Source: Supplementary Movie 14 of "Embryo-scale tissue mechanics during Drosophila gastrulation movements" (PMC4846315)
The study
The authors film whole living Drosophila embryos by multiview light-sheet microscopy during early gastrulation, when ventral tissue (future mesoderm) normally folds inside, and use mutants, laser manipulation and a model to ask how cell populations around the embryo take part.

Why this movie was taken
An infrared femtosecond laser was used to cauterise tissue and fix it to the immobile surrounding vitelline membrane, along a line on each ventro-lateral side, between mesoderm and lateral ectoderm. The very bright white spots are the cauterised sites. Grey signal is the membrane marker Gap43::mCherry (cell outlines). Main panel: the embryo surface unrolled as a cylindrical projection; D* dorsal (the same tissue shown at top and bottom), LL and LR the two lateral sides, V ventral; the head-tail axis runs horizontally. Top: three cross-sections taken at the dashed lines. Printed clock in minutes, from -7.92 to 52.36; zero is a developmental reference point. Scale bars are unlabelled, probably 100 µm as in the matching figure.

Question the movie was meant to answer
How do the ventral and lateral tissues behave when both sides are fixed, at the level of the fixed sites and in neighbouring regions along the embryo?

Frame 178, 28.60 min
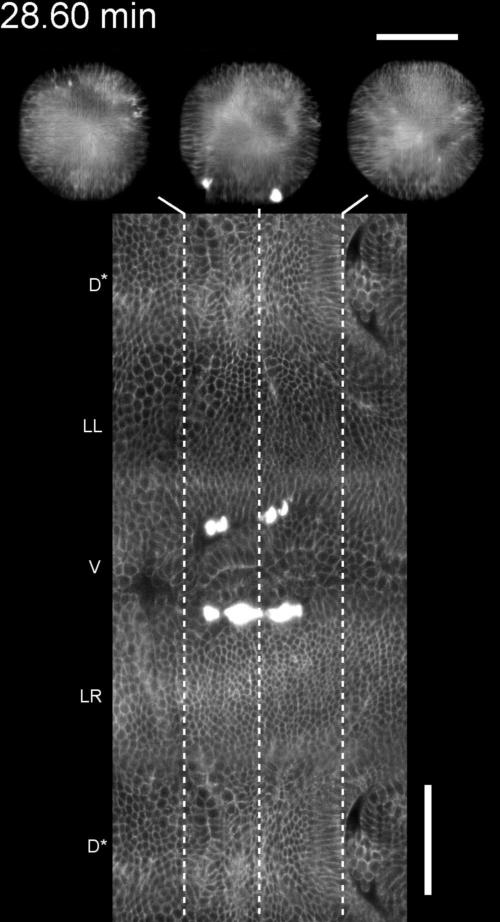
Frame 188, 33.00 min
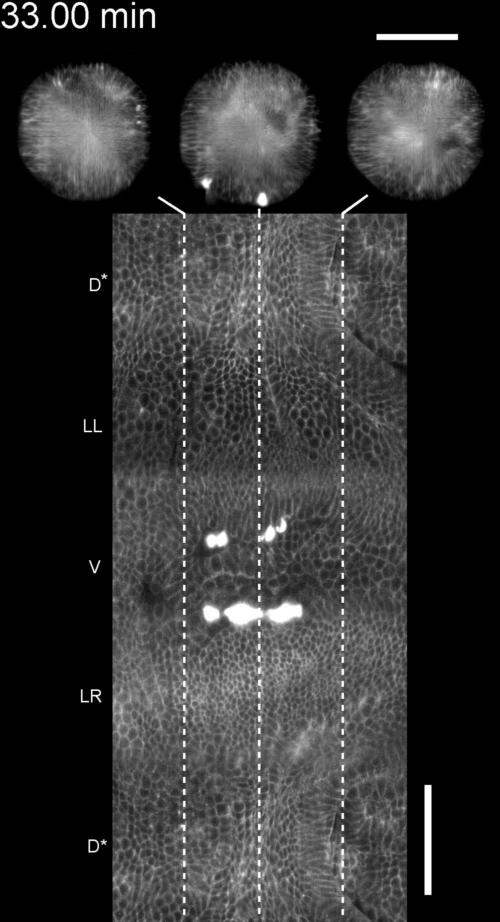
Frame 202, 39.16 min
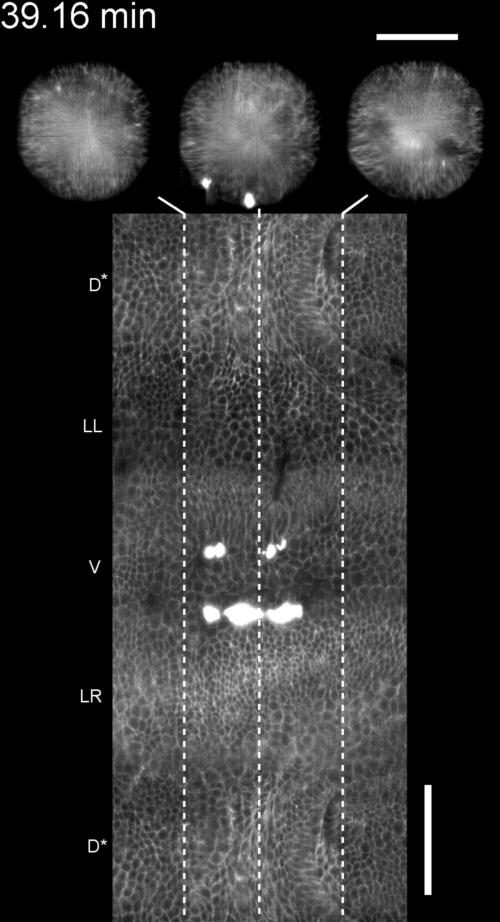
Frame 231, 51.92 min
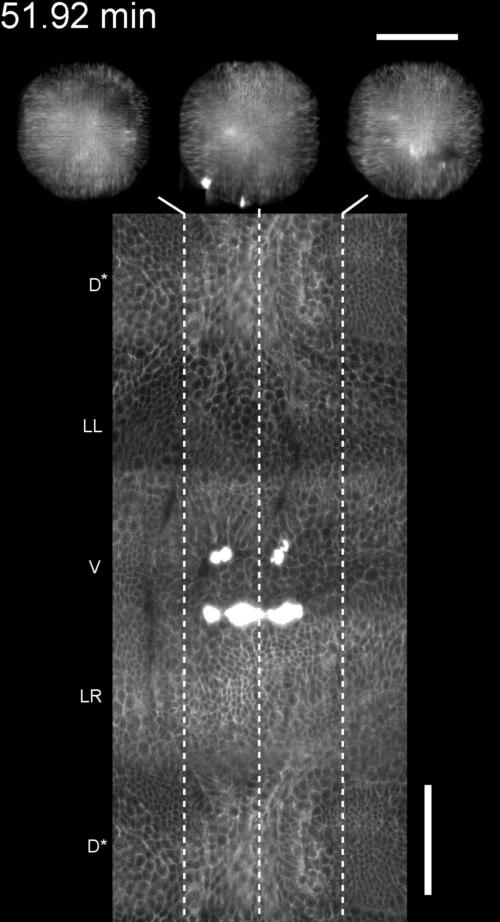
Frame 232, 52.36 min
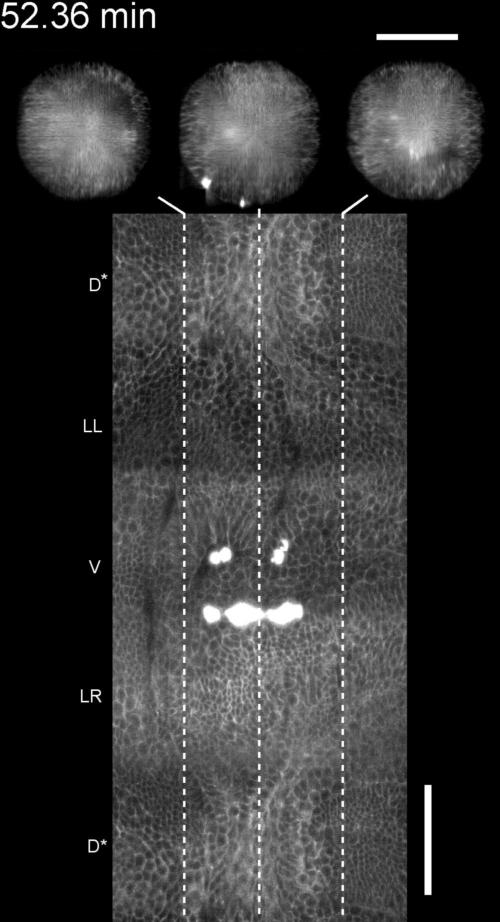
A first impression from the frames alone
Folding may stop because exposed mesoderm enters mitosis, not because contractility simply runs out. Seen: from about 28 min many ventral cells that remain outside show broad, open, often rounded apices, at about the time broad rounded cells appear in ectoderm patches, and further slack gives no lasting fold. Established: mesoderm is programmed for early cycle-14 mitosis, Tribbles delays it, and premature mitosis in tribbles mutants impairs furrow formation. Inference: mesoderm trapped outside may reach its mitotic time, round up and lose apical tension, which would set a clock limit on rescue by release. No chromosomes or cleavages are resolved.

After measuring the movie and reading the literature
Stranded fly mesoderm reopens; division remains unproven
In two fly embryos whose mesoderm was kept from folding inside, the cells left on the surface lost their narrow tops and became broad; two cells in one embryo looked as if they later divided, but whether division stops the folding is untested.

Whether mitosis stops the folding cannot be decided from these movies: there is no chromosome, myosin or fate marker. Two parts of the observation also failed when measured.

Normally the fly mesoderm folds inside before it divides. Here both borders were glued to the vitelline membrane; the left side later came loose. The exposed cells are indeed broad: between the burns about 90-110 um2 at 28-33 min, against about 35 in lateral ectoderm. But broad apices do not begin at 28 min. Flank cells are stretched at 16 min and the constricted band breaks up from about 18-22 min. Nor is there no lasting fold: the freed burn travels about 59 um, 24 um of it after 28 min, stopping at about 36-40 min, and the paper reports a delayed invagination with an internal mass outlined at t3. As a population the cells are no rounder than lateral ectoderm; rounding is seen in single cells only.

Reopening is seen in 2 of 2 embryos. In Movie 15, fixed on both sides and never released, the midline band dims and spreads from about 24-28 min and median area rises from 47-58 to 87 um2. Its cell count fell and no division was identified by 40 min, which speaks against early division, though cells also spread out of the window.

Division rests on two cells in one embryo, of about 24 outlined between the burns, that look as if they cleave at 46-47 min. Behind the burns area falls between 38 and 44 min alongside a dividing head patch, but less so in a larger window, and influx of small cells could contribute. That fall overlaps the halt of the sheet, so a link is neither shown nor excluded.

The order seen is reopening first, candidate cleavage some 20 min later. Early mitotic entry, invisible here, could still cause reopening; so could loss of contractility or, in Movie 14, the release itself. The halt may simply be the geometric end of the rescue.

The principle is in print: PMC9081377 reports that in two of seven laser-treated embryos division began before invagination and disrupted apical constriction; PMC7054018 reviews the genes that hold division back. What remains is a new setting and a tentative order. Supplementary figure images were not viewed. Histone and myosin markers with string mutants would decide.

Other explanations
(a) Loss of apical contractility without mitosis, about 35 % as main cause of reopening. For: gradual reopening, no rise in cell number in Movie 15. Against: single cells look mitotic. Untested: no myosin signal in these movies. 
(b) Rescue reaches its geometric end, about 35 % as main cause of the final halt. For: an invaginated mass is outlined at t3 (Fig. 4j) as the left sheet comes to rest. Against: it rests about 60 px (54 um) short of the right burn, with ventral cells still outside. 
(c) Late exposed cells are mesectoderm or ectoderm, about 30 %. For: no fate marker and the left sheet has slid in. Against: they lie between burns placed at the mesoderm-ectoderm border; they are about three times lateral-ectoderm area at 28-33 min, though only about 1.6 times at 52 min. 
(d) Changed load after release starts the reopening in Movie 14, about 30 %: breakup of the band coincides with detachment at 18.5-20 min. Against as a general cause: Movie 15 reopens without release. 
(e) Laser damage, about 10 %. Against: Movie 15 burns are far from the midline. 
(f) Projection or outlining artefact, about 5 % for the size difference; higher, about 25 %, for the two candidate cleavages. These causes can act together.

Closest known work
NEAREST, PMC9081377 (passages opened): in two of seven laser-treated embryos 'the mesodermal tissue did not invaginate before the onset of cell division, which disrupted apical constriction altogether', citing Grosshans and Wieschaus 2000 and Seher and Leptin 2000. Same: delayed wild-type mesoderm meets division outside and loses constriction. Left as new here: only the setting (apical fixation, with and without release) and the order, reopening before any division visible to us. 
PMC7054018 (passages opened): Twist targets tribbles and fruehstart repress divisions that otherwise disrupt invagination. Same principle, premature mitosis in mutants. 
PMC9262390 (passages opened): cites Ko, Kalakuntla and Martin 2020 for apical relaxation on mitotic entry; that paper was not found by search and not opened. 
PMC8896829 (abstract and passages opened): actomyosin is needed only before a transitional state; no division during normal furrow formation. 
PMC9187723 (passages opened): cauterisation and furrow mechanics; no exposed-cell mitosis in the passages read.

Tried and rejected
Cell number as a division test in Movie 15 came out against division by 40 min, with the limits given. Axis ratio as a rounding test in Movie 14 did not separate exposed cells from lateral ectoderm. A candidate division in frames 192-197 was ambiguous. Speeds printed in a check used a cropped bar and were corrected by hand. No individual cells were tracked automatically and no blind scoring was done. Movies 1 and 10 were too short; Movie 8 was not examined.

